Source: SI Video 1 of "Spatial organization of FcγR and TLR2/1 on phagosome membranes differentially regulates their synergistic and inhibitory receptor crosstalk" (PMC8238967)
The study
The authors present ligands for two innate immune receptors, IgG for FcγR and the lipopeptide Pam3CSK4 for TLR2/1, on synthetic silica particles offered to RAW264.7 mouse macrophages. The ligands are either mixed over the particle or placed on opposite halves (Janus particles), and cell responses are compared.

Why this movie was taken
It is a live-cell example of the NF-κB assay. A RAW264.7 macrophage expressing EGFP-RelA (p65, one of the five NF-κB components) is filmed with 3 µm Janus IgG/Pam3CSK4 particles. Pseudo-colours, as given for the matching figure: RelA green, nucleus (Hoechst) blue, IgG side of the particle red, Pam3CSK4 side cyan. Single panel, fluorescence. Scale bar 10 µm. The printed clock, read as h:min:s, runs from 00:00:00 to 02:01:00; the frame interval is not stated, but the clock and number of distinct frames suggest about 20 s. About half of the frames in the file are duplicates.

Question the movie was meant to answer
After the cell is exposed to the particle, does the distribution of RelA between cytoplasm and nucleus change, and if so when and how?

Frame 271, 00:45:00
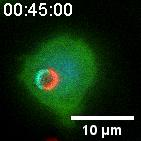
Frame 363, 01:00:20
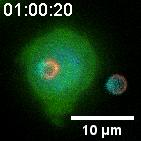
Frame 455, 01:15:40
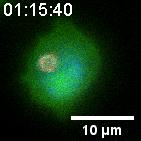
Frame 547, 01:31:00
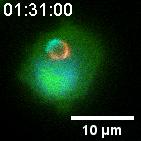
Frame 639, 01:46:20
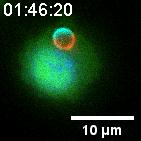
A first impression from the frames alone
The particle travels roughly a quarter turn around the nucleus and turns by about the same angle, so its IgG face stays toward the nucleus. At 0:45:00 the particle sits beside the nucleus with IgG facing it. By 1:43:40–1:47:20 the particle has moved to a neighbouring side, roughly 90–100° around the nucleus by eye. Its IgG axis has turned by a similar angle in the same sense, with an out-of-plane tilt around 1:15. The notes report a persistent IgG-inward orientation, but a fixed orientation in space would have lost the nucleus-facing geometry during this orbit. The matched turning suggests either that nucleus, particle and cytoplasm turn as one body, or that the IgG side of the phagosome is tethered to a perinuclear structure such as microtubules near the centrosome. The tether is inference. A two-faced particle makes phagosome orientation readable, so an organelle-referenced orientation would be worth establishing.

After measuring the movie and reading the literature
Swallowed two-faced bead circles nucleus, loosely facing it
In the one macrophage filmed, a swallowed two-faced bead moved about 135° around the nucleus as seen from above while its antibody side turned only about 60° overall, so that side stayed roughly inward but was not shown to be locked to the nucleus.

What cannot be tested comes first: this is one particle in one cell in one movie, in 2D, with no centrosome, microtubule or drug control. Any cause is therefore untested, and the one runnable test, covariance across the claimed interval, did not support locking.

A macrophage has swallowed a 3 µm bead carrying IgG on one half and a TLR2 ligand on the other. The first reader saw it move round the nucleus and turn by a matching angle, keeping IgG inward.

The bead does change sides. Its bearing to the nucleus swings by -136° between about 45 and 105 min. The IgG axis changes by only about -60° (all estimates -54 to -71°). The apparent match comes from two end points where IgG lies within about 45° of the nucleus. In between, the bearing turns clockwise by about 65° while the IgG axis does not: the red channel turns the other way by about 80°, the combined red-cyan axis by 42°, and the cyan axis, contaminated by nuclear light, by 10°. The bead goes nearly end-on at about 75 min. Afterwards both angles turn the same way (r = 0.97); this is nominally significant (p 0.017-0.032 for starts before 90 min) but not after allowing for choice of window (p 0.085-0.25). Over the full interval, shuffled walks do as well (p 0.09-0.30), with low power.

Evidence for a loose inward bias is real. IgG lies within 90° of the nucleus in nearly all frames, and the combined axis averages no more than 57° away. An inward start is expected if the IgG side leads uptake (inference).

Rotation of the whole cell in the image plane is unlikely, since the bright Hoechst side and the cell's long axis largely hold direction. The RelA lobe and stepwise texture matching do drift clockwise, but RelA is entering the nucleus then, so the pattern is a poor landmark.

Depth is the main reservation. From 44 to about 70 min the bead overlaps the nucleus in projection. With one assumed sign the 3D offset stays within about 40°, with the other it exceeds 100°.

Fig. 4a of the source displays this cell but the paper discusses only RelA. Phagosome translation and rotation are known (PMC9512794), as is nucleus-side enrichment of dynein and microtubules on 3 µm phagosomes (PMC5719076). What remains new is a descriptive trace of one particle. Ordinary phagosome motion with a loose inward bias is the best account (about 68%).

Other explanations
1. IgG side tethered to nucleus, centrosome or microtubules, about 14%. For: persistent inward bias (joint axis); late co-turning; and, in a model assuming contact at 30 px and equal z-sign, a 3D offset of 19-42° throughout. Against: the opposite z-sign gives up to 133°; unequal net turns; counter-turn from 45 to 70 min of 10-82° depending on channel; nothing labelled.
2. Nucleus, particle and cytoplasm turning as one body in the image plane, about 5%. For: the GFP-RelA lobe shifts clockwise by about 75° (66-110 min), and stepwise texture matching drifts clockwise (cumulative about -66° blue, -102° green by 108 min). Against: the bright Hoechst side stays mostly at 0-30° (one -30°) while the nucleus-to-particle direction goes from -172° to 66°; the cell's long axis stays at 45-76° from 62 to 90 min; direct long-interval blue matching gives only -15 to -24°, then -9°, against bearing changes of -53 to -70°; the offset changes sign. The texture measure recovers an imposed 30° turn, but RelA import changes the pattern.
3. Particle and nearby cytoplasm turning together only after about 78 min, about 13%. For: R 0.97. Against: red IgG turned 36° more than the bearing, onset coincides with recovery from the tilt, and significance does not survive window choice.
4. Measurement artefact: rejected for the end points (all axes agree within about 15°); real for the size of the counter-turn and at 74-78 min.

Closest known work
Nearest: PMC9512794 (opened at passages). Same: anisotropic particles report translation and rotation of single phagosomes in macrophages, with centripetal motion, rotation up to 0.15 rad/s, and loss of rapid motion after nocodazole. Differs: 1 µm snowman particles; passages read report velocity, not a ligand face's angle to the nucleus.
PMC5719076 (opened at passages). Same: 3 µm phagosomes moving persistently to the nucleus, with dynein and microtubules denser on the nucleus side. Differs: no orientation of the particle itself in the passages read.
PMC3088656 and PMC13507173 (abstracts only, not opened): motor arrangement on a cargo; dynein forces on phagosomes.
PMC8238967 (source, opened).
Left as new: only a descriptive trace of ligand-face angle against nuclear bearing for 1 particle.

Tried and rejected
Covariance over the claimed interval: not beyond chance, low power. Late-window covariance: nominal p 0.017-0.032, not significant after window choice. My earlier reading that IgG clearly faced away at 65-78 min: narrowed, because the joint red-cyan axis stays within 57° in 6-min bins. Rigid in-plane rotation from nuclear texture, Hoechst and GFP dipoles and cell long axis: discordant. Repeated or frozen frames: none among those kept (minimum mean difference 4.6 grey levels). 3D reconstruction: only a sign-ambiguous bound. Ten literature searches (including nuclear and bead rotation) gave no direct precedent; titles and abstracts in PMC only.

